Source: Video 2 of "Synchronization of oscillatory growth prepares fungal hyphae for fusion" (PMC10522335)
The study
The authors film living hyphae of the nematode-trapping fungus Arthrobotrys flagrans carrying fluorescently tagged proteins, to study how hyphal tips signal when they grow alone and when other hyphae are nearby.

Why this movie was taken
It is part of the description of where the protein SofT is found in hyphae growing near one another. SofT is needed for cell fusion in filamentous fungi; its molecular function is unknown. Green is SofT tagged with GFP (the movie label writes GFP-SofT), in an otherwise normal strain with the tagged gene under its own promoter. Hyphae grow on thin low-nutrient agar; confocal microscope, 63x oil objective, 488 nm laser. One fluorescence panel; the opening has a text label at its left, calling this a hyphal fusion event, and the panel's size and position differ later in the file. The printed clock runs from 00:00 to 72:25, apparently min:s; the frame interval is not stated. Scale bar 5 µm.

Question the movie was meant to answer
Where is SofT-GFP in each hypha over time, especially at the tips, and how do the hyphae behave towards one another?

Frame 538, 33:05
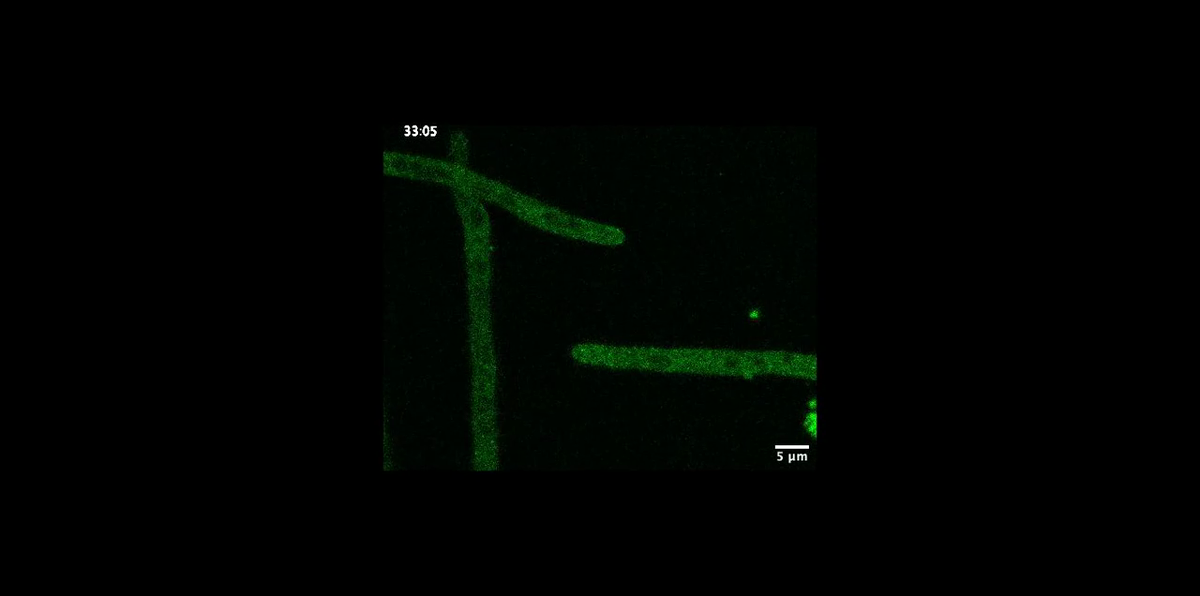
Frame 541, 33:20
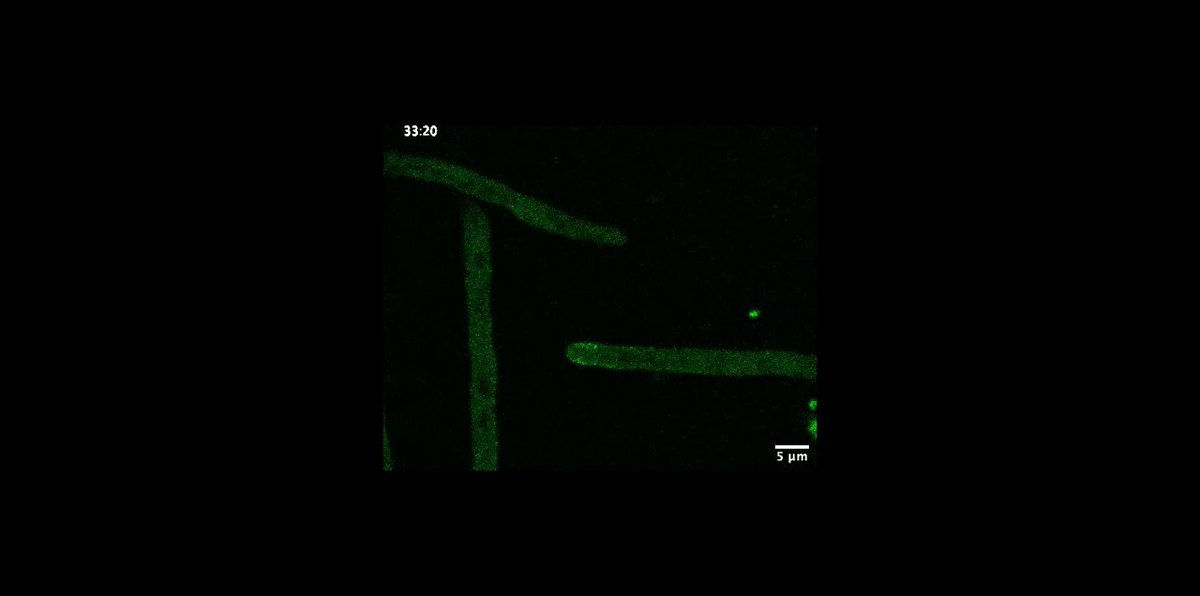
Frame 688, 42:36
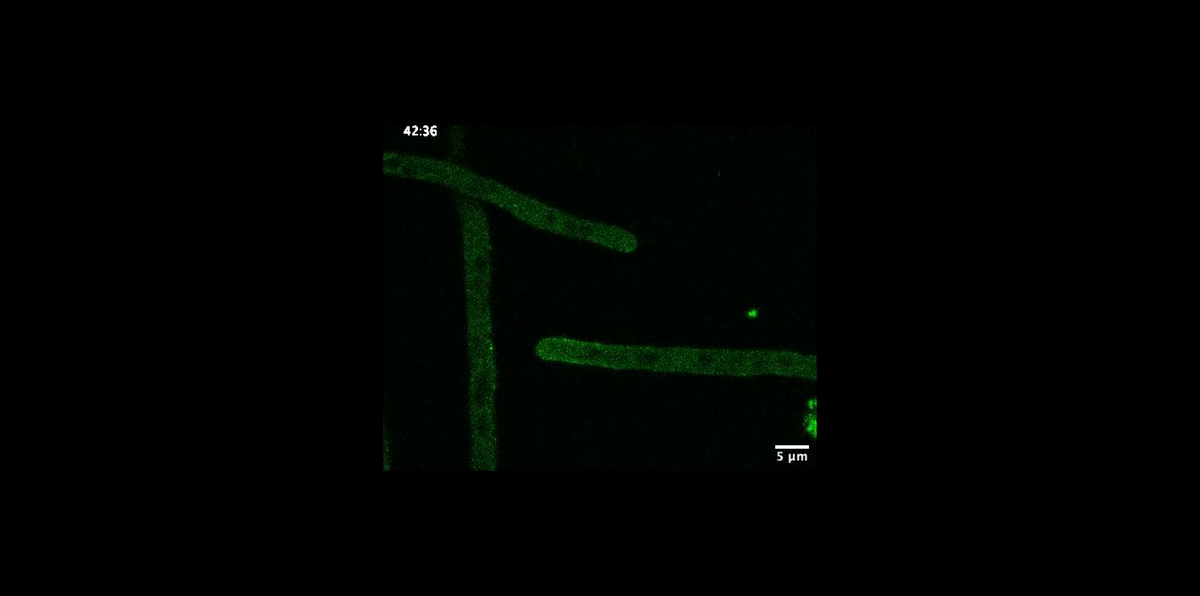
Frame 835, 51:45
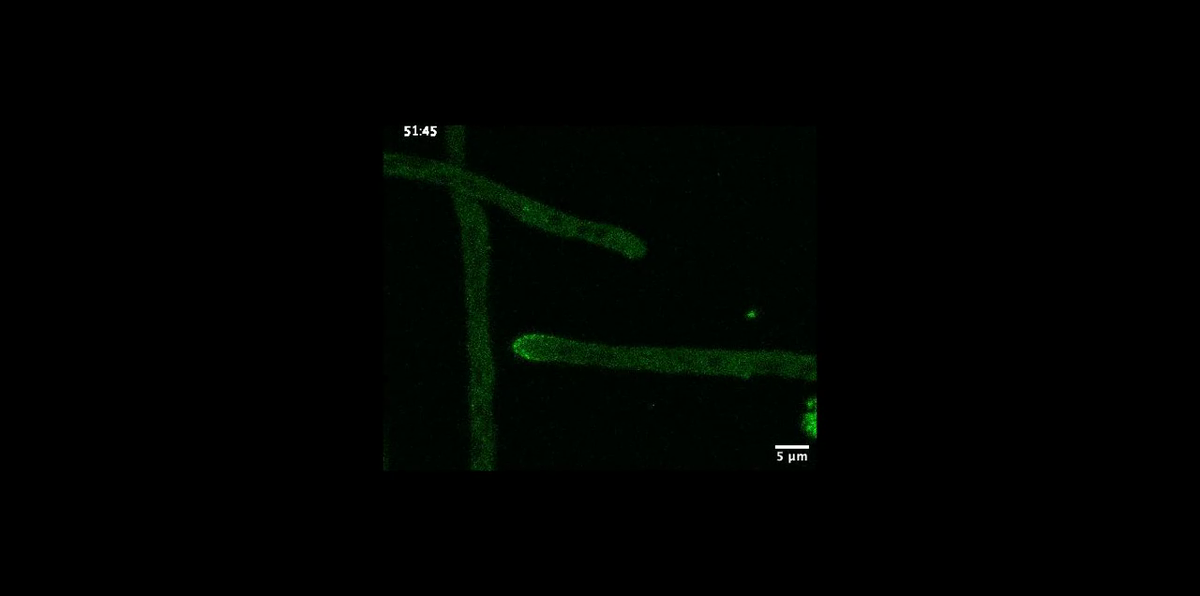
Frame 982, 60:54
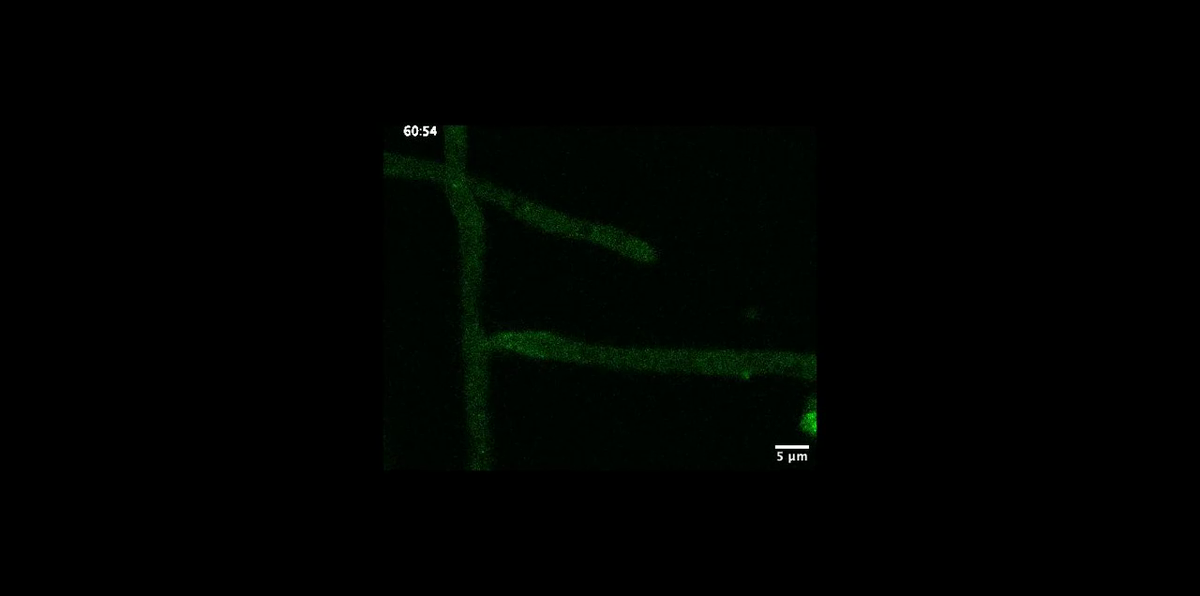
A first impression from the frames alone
A non-growing side wall takes up the SofT rhythm of an approaching tip, about 45 s behind it. Seen: specks line the facing flank after tip bursts, faintly from about 34 min with the tip many µm away, clearly at 48:29 and 50:14, then 44-52 s after each tip cap at 52:00, 53:07 and 55:07. Stretches farther along the flank do not keep the beat clearly. In Neurospora, SO alternation is described mainly for facing germling tips. Inference: a diffusible cue from a tip can set up a responding oscillator in mature cortex. The delay may be a signalling time constant, since it stays near 45 s in many rounds while the cycle length varies.

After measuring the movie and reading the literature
Side wall alternates SofT pulses with approaching tip
As one fungal tip nears the side of another hypha, the wall facing it lights up with the fusion protein SofT in turn with the tip; this alternation is already starred in the source paper's figure of the same movie, and a fixed 45-second delay fits this movie's last five rounds but not the other two movies.

A hypha can fuse with another's side, not only its tip. Here a tip grows leftwards towards a vertical hypha whose own tip has already passed out of view. The reader saw SofT specks on the facing side wall after each tip burst and proposed a responding oscillator with a fixed delay near 45 s.

The specks are real. Flank peaks fall in the half-cycle opposite the tip in 5 of 5 rounds at 48-56 min and 6 of 7 at 34-48 min, but in 10 of 18 before 32 min, which is chance. The late pulses are over seven times their early size and lie within 1 µm of the tip axis. The onset at 34 min is less safe: focus jumped at 33 min, and early pulses also appear on distant and opposite walls.

The delay gives a divided answer. In this movie's last five rounds it is 45-53 s whatever the period, as the reader said. In Video 8 it runs from 34 to 81 s and lengthens with the period; in Video 5 it is 44-51 s for three rounds, then zero for two, before the dialogue. Across movies, coupled oscillators settling into antiphase fit better than a wall driven at a fixed time. No experiment here tests the diffusible cue or who leads.

The paper has the main result. Figure 1-figure supplement 1b stars flank, tip and flank in this movie; Figure 3f plots a side-wall trace; Figure 3-figure supplement 2b shows actin alternating between a tip and a side wall; the model predicts antiphase as distance falls. The nearest independent paper opened, PMC4239118, reports alternation of HAM-5 and SOFT in mature Neurospora colonies.

What the paper does not appear to describe is spreading within each pulse. In Video 8 the wall farther from the facing patch lights up later in 8 of 8 pulses on one side, 7 of 8 on the other, and the opposite wall in 8 of 8. Late in Video 2 it is 4 of 5 on each side. But earlier in Video 2 it is 1 of 3, and in Video 5 2 of 5. So this is a lead from one movie and part of another, found after the fact, and release with rebinding would look the same as a wave. Outline kymographs over the authors' 18 hyphae would test it. As handed in, the finding is confirmed but already shown in the source.

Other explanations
1. Tip leads, wall follows at a constant time. For: 5 of 5 late rounds of Video 2 at 45-53 s, uncorrelated with period. Against: Video 8 lags rise with period; two in-phase rounds in Video 5. About 10%.
2. The vertical hypha's own rhythm carried from its distant tip. For: weak pulses on both walls at 33-41 min. Against: later pulses peak opposite the approaching tip. About 4% as the whole explanation; possible for the early pulses.
3. Focus or brightness artefact. For: jumps at 33 and 62 min. Against: local, opposite in phase to the tip, repeats in Video 8. About 1%; larger for the 34 min onset alone.
4. Light bleeding from the tip. Against: flank is bright when the tip is dim, with a dark gap between. Under 1%.

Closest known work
PMC10522335 (source; passages and figures opened) is nearest: same phenomenon and movie. Left as new: only the lag values, the distance profile, and the tentative spread.
PMC4239118 (opened, passages): Neurospora HAM-5 and SOFT alternate in communicating hyphae of mature colonies, so not confined to germlings; tips and contact sites, no side-wall profile in passages read.
PMC13075794 (opened, passages): SO moves alternately between partner membranes; EOP-1 oscillates cell-autonomously; tips.
PMC4238974 (abstract only): MAK-2/HAM-5 out of phase with SOFT at germling tips.

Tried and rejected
'A fixed delay is excluded' (my first draft): withdrawn for Video 2, where the last five lags are 45-53 s regardless of period; it fails only in Videos 5 and 8. Early 33-41 min pulses as proof of long-range sensing: not accepted (focus jump; other walls pulse). Spread as general to all movies: rejected, Video 5 does not show it. Opposite wall as mere cytoplasm depletion: in Video 8 core (about 70°) and opposite wall (about 320°) differ. A check gave NaN for Video 2 walls; repeated in a check. Many short-window surrogate p values exceed 0.05.

